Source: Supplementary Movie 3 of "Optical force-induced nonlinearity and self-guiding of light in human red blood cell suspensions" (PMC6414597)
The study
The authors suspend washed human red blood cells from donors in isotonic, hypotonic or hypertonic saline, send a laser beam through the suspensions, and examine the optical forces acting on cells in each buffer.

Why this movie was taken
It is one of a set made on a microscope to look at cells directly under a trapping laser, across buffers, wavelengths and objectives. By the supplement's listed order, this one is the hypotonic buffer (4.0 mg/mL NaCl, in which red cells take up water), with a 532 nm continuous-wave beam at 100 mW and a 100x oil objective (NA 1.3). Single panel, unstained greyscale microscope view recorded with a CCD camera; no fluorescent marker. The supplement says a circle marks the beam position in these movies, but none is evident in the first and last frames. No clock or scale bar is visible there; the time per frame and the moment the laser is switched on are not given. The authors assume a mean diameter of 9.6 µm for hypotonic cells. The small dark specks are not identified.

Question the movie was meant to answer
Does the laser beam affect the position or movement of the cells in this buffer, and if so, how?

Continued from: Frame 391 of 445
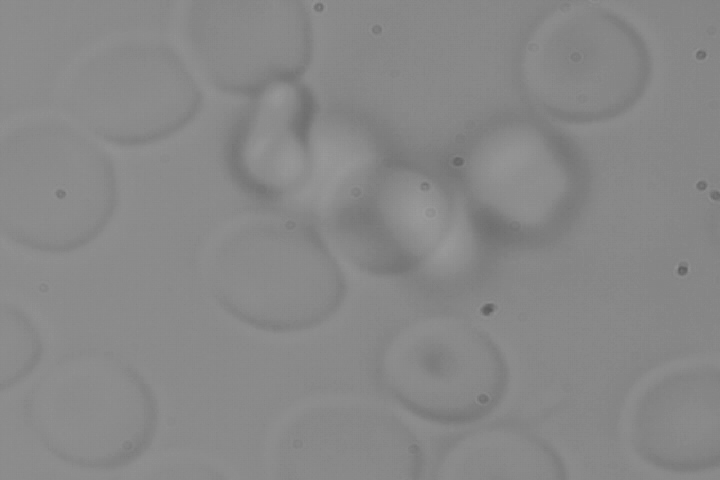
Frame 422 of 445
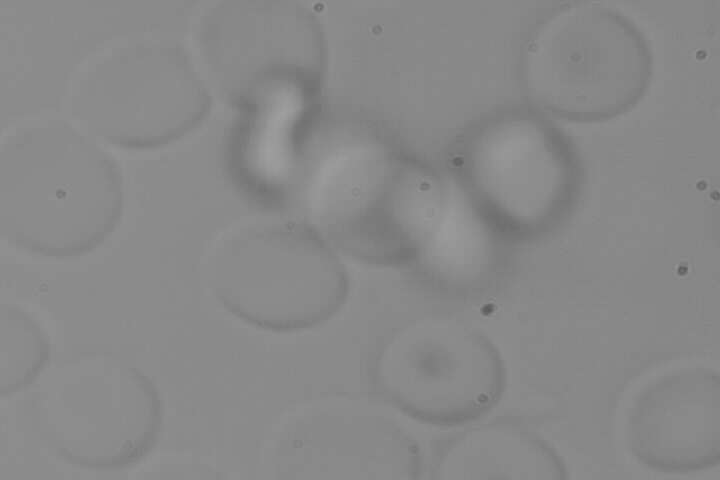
The third cell is now turning nearly edge-on in the trap. It first kinks at its waist, its two lobes offset by about frame 401, then straightens after about frame 412 into a narrow, slightly S-shaped bar with thick dark flanks. Trapped discs turn their plane along the beam (PMC9867239), and a dimpled cell seen from the side has a narrow waist, so rotation explains most of this; the passing kink suggests that the membrane may also bend. Both need spare membrane despite the swelling.

The top-edge cell moves down and sideways, and the third cell's dark, blurred upper rim now crosses its lower part. This overlap supports its recruitment, although it stays fairly sharp.

The left neighbour shifts into the central pair as the lower-right neighbour slides toward it, and their overlap deepens. The second cell is more exposed on the opposite side, so it is still moving outward. The first cell's rim contracts and darkens, suggesting that it is returning toward focus now that it lies well away from the trapping spot, though tilt could contribute.

Outer cells on the left drift slightly inward, while the far-right cell barely moves, so clear attraction remains local.

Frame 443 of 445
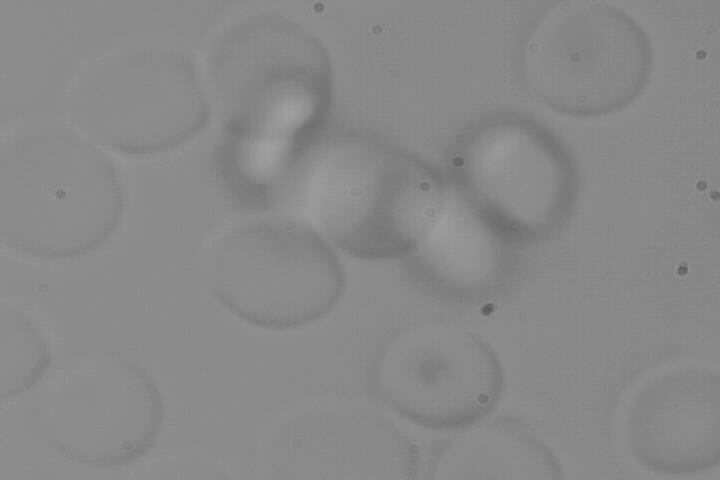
The top-edge cell is now clearly being recruited, even though the cells to either side of it move differently. It descends steadily until its whole outline is in view, and its lower margin crosses the third cell, dividing that cell's bright bar into two patches, at the same spot where the earlier cells turned. Its own rim stays fairly sharp, so it has probably not yet shifted far along the optical axis. The third cell keeps rotating, its upper end swinging away from its lower end. The two patches could also reflect a deeper waist, but the newcomer's margin explains the split well.

In the central pair, the lower-right neighbour edges upward over or under the increasingly diffuse left neighbour, while the second cell creeps outward. The cell bordering the cluster from below, unaffected until now, darkens along its upper flank where the left neighbour's blurred edge meets it; it stays in focus, so shadowing is likelier than capture. The first cell's rim narrows a little further, supporting a return toward focus away from the trap. It remains a closed, strongly contrasting cell, with no sign of rupture.

Among the outer cells, the dimpled cell shifts slightly away, the upper-left cell slightly inward, and the far-right cell barely moves. Serial trapping at one spot, with earlier cells passing out on one side, remains the best reading, although heating-driven flow is not excluded.

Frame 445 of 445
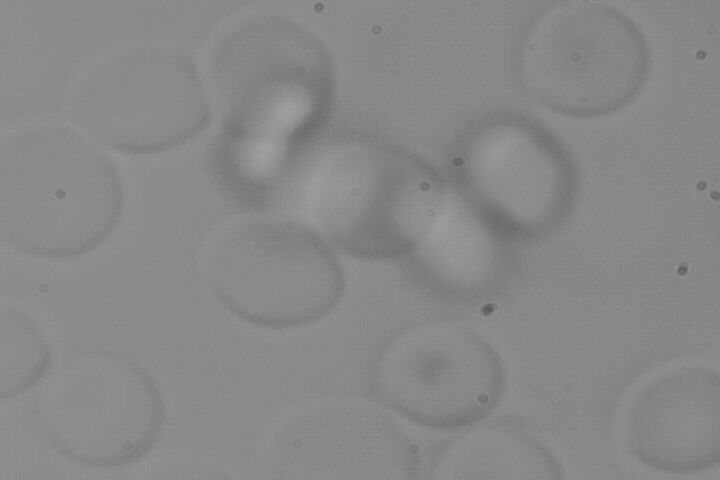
The system barely changes over these last two frames, so the trapped group ends still crowded and overlapping rather than released. The top-edge cell keeps its lower margin across the narrowed third cell, whose bright interior stays divided in two. The small shifts of the upper-left and upper-right cells are too brief to count as attraction.

The movie ends after four swollen cells have in turn reached the same small spot, gone out of focus or turned there, and, for the first three, moved off toward one side, while others nearby stay in focus. This fits a stationary beam whose gradient force draws in haemoglobin-filled cells that remain optically denser than the dilute saline, and whose scattering force pushes them on along its axis; contact between cells probably helps to move them. The third cell's narrow, waisted shape suggests that at least some cells kept spare membrane despite swelling. The first cell ends closed and partly back in focus, with no visible rupture, though slow haemoglobin leakage cannot be excluded. Without a visible beam or a laser-off comparison, heating-driven flow also remains possible.

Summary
Human red cells are haemoglobin-filled membrane bags. In dilute saline they take up water, swell and lose optical contrast, but intact cells should remain denser than the medium. A focused beam can then draw them sideways to its brightest region (gradient force) and push them along its axis (scattering force). Times are frame numbers because no clock is shown. Initially, most cells are broad and rounded. By frame 19 one narrows, probably tilting, and by frame 43 it defocuses as neighbours approach. A second cell overlaps it by frame 86 and changes in the same way, in the same place, by frame 117. The left neighbour follows, overlapping from about frame 202 and blurring there by frame 253. A third cell, from the upper right, stacks on it by frame 361 and narrows to a waisted, probably edge-on bar by frame 422. The top-edge cell overlaps that bar by frame 443. The first, second and left cells each move off toward the same side, the first by nearly two cell diameters. The lower-right neighbour is overlapped by these departing cells but stays in focus. Cell identities are partly inferred through overlaps.

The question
The movie answers this partly. Swollen cells move to one fixed spot, and four of them turn or leave focus there in turn, within about a fifth of a cell diameter of each other (frames 19–43, 101–144, 233–276 and 361–422). Distant cells shift less and in mixed directions, so uniform drift cannot explain it; a stationary 532 nm beam would. Capture is not lasting: three cells pass through and out on one side. That fits a strong forward push better than shoving by newcomers alone, because the third cell arrived from the side on which the left neighbour left. In the companion film of hypotonic cells at 960 nm, cells move to the marked beam and then stay. The laser's causal role is not shown directly here, because no beam or laser-off period is evident. Heating-driven flow remains possible, although work on sheep red cells judged thermal effects minor beside gradient and scattering forces (PMC9391334). Force cannot be measured without time and length scales.

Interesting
1. The third cell becomes notched and bar-like (frames 391–422). It probably turned edge-on while keeping a dimple, so it retained spare membrane despite swelling. Confidence is moderate for the turn and low for true bending, since tilt and overlap can mimic a fold. Three-dimensional imaging with a membrane dye, across graded osmolarities, would test this.

2. The first cell blurs, moves outward, then comes partly back toward focus with a closed outline (frames 391–443). It may have survived trapping without rupture, in saline near the strength at which half of red cells lyse (PMC12920795). Confidence is high for the closed outline but low for full integrity, because slow haemoglobin leakage would be hard to see. Single-cell haemoglobin absorption and an impermeant dye, with laser-off controls, would test this.

3. One cell keeps a dark centre throughout, while most look featureless. It may have swollen less, through differences in cell age, ion content or surface-to-volume ratio, which might also alter trapping. Confidence is low to moderate, because focus contributes. Quantitative phase imaging of volume and haemoglobin, followed by trapping the same cells, would test this.

